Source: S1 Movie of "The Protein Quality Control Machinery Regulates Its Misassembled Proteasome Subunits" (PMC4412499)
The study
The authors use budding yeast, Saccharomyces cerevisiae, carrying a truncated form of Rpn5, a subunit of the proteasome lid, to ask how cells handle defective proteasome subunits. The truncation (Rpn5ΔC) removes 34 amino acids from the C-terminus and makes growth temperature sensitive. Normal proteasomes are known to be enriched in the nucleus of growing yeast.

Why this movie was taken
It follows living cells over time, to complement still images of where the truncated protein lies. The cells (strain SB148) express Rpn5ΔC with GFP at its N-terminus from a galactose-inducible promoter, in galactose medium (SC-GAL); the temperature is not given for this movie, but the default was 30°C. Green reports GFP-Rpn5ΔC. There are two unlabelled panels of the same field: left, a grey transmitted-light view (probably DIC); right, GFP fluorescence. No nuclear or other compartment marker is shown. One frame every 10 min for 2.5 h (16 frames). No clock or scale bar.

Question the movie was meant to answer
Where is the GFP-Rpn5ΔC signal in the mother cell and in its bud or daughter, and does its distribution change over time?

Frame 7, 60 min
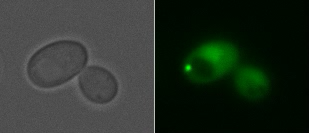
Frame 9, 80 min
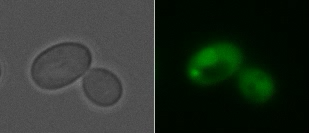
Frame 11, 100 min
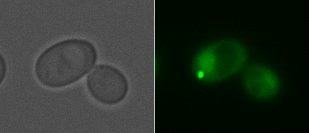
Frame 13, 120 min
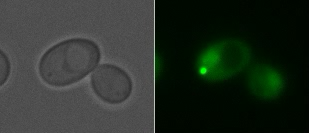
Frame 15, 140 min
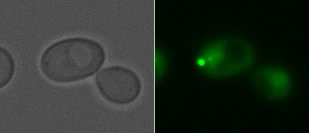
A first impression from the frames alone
A nucleus-like patch travels to the deposit's end and stays beside the deposit. Seen: a brighter rounded patch appears beside the vacuole at 50-60 min, slides along one flank at 70-80 min, reaches the deposit's end by 90 min and remains next to the focus to 150 min. The large vacuole takes the daughter-side half over the same interval. Inference: after nuclear division the mother's nucleus may be carried to the far pole, changing the deposit's neighbour from vacuole to nucleus. That matters for classification, because a vacuole-side IPOD and a nucleus-side inclusion could look like different sites when only the organelles have moved. Contact may be only overlap in projection.

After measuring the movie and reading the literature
Nucleus-like patch moves beside the protein deposit
In the one mother yeast cell filmed, a bright patch that is probably the nucleus moved to the far end and came to lie beside a deposit of faulty protein, while the vacuole moved the opposite way.

This rests on 1 of 1 mother cell and one passage. Three tests the claim needs cannot be run: there is no nuclear marker, no 3D, and no second movie.

The mother carries one bright deposit of truncated Rpn5 at the pole away from its daughter. The reader saw a nucleus-like patch travel to that pole. The travel is there, but its start was misdescribed. The patch lies in the daughter-facing half from the first frame (about +0.3 on the long axis), drifts from 50 min (+0.04 at 70, -0.10 at 80) and sits at about -0.4 from 90 to 150 min, while the deposit keeps its pole. The dark vacuole goes the other way. Patch-to-deposit distance falls from 32-38 to 8-14 px; vacuole-to-deposit distance rises from 13-19 px (10-80 min) to 28-38 px. A measure that needs no patch detector agrees: the GFP centre of mass changes side between 70 and 90 min, and the bright transmitted-light region moves oppositely. Two results are less tidy: at 0 min the darkest region was not beside the deposit (31 px), and pixel-level GFP and transmitted light are not anticorrelated.

The patch is probably nucleus. At 70-80 min it is about 1.4 times brighter than neck-side cytoplasm at the same depth, and diffuse GFP-Rpn5 lies over DAPI in the paper's stills. But that control worked in only two frames before the swap, and thickness is not excluded. Closeness to the deposit is overlap in projection.

The reader's cause, nuclear division, is weaker. The bud stops growing near 80 min and the neck signal falls. Against it, no nucleus in the neck was caught, the patch's summed excess rose instead of halving, and daughter contrast gives no clear arrival time. Displacement by the vacuole is as likely.

Classification in the paper is not at risk: the deposit was called IPOD from Hsp104 and Rnq1, not its neighbour. Its Nic96 stills already show deposits touching and apart from nuclei, while its model draws the IPOD against the vacuole. S2A stills could not be opened. The nearest other paper opened describes proteasome condensates that contact and leave the nucleus after glucose recovery. What is left as new is one time course in which the deposit holds still and its neighbours change. I found no paper reporting this, in a limited search, but organelle movement in a small cell would predict it. It is a modest caution about snapshots. Nuclear and vacuole-membrane markers in 3D, through several divisions, would settle it.

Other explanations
1. Cytoplasm squeezed into the vacuole-free side (0.25). For: the patch always lies on the side away from the vacuole, and at 20 min its edge is the vacuole's straight edge. Against: at 70-80 min it is about 1.4 times brighter than neck-side cytoplasm at the same depth, though cell thickness is not excluded.
2. Vacuole growth or movement pushes the nucleus (0.4 as the cause; compatible with the best reading). For: the two move in mirror image and the vacuole swap is abrupt at 80-90 min. Against: the patch already shifts at 50-70 min while the vacuole stays put.
3. Cell roll or tilt (0.05). For: the deposit shifts across the short axis and dims. Against: the outline is stable (DIC area 2069-2196 px) and the deposit keeps its pole; a roll about the long axis cannot move the patch 0.7 half-axes along it.
4. Plane change (0.1 for the whole effect). For: dimming at 80 and 110 min. Against: the patch drifts in one direction over five frames.
5. Attraction or tethering of the nucleus to the deposit (0.05). For: they stay together for 60 min. Against: with the vacuole filling the other half, little other room is left.

A small second spot at 120-140 min, 11-13 px from the deposit (detector z 4.5, 6.5, 7.4), could be the juxtanuclear body or a piece of the deposit. It is gone at 150 min (z 3.4), and spot-free frames reach z 3.9.

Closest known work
Nearest: PMC4412499 (the source, opened). Same strain and deposit; its stills already show variable deposit-nucleus spacing. Left as new: one time course in which that spacing changes.
PMC11920827 (opened): proteasome condensates repeatedly contact and leave the nuclear periphery. Same: a proteasome body changes its proximity to the nucleus. Differs: glucose recovery, and the condensate is described as moving.
PMC8627559 (opened): nucleus moves to near the neck and enters nearly full-size buds. Differs: no deposit; mother nucleus after division not followed in the passages read.
PMC10298490 (opened): nucleus stretched through the neck in anaphase; nucleus-vacuole associations. No IPOD in the passages read.
PMC11372896 (opened): JUNQ at the nucleus-vacuole junction, IPOD peripheral; position relative to organelles is used to classify. No swap beside a fixed IPOD in the passages read.
PMC5331209, PMC6052365 (opened): IPOD described as vacuole-associated and next to the PAS.
PMC4635334 (opened): how the age-related deposit lies relative to organelles is left open.
PMC6962763 (opened): review by the source group; no such dynamics in the passages read.

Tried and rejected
The first segmentation failed at frame 2 because mother and bud merged; it was redone with adaptive splitting. DIC neck finding failed at 0 and 40 min, and the DIC daughter outline is clipped in several frames, so no claim about an anaphase bridge is made. Edge distance (6 px) was rejected as a contact measure because it equals the mask radius. The fall in 75%-of-peak patch area (224-412 px at 0-40 min, 104-208 px at 90-150) was rejected as evidence of nuclear division: it depends on contrast, and the patch's summed excess rises. Same-depth cytoplasm control: neck side unsampled at 0-60 min.

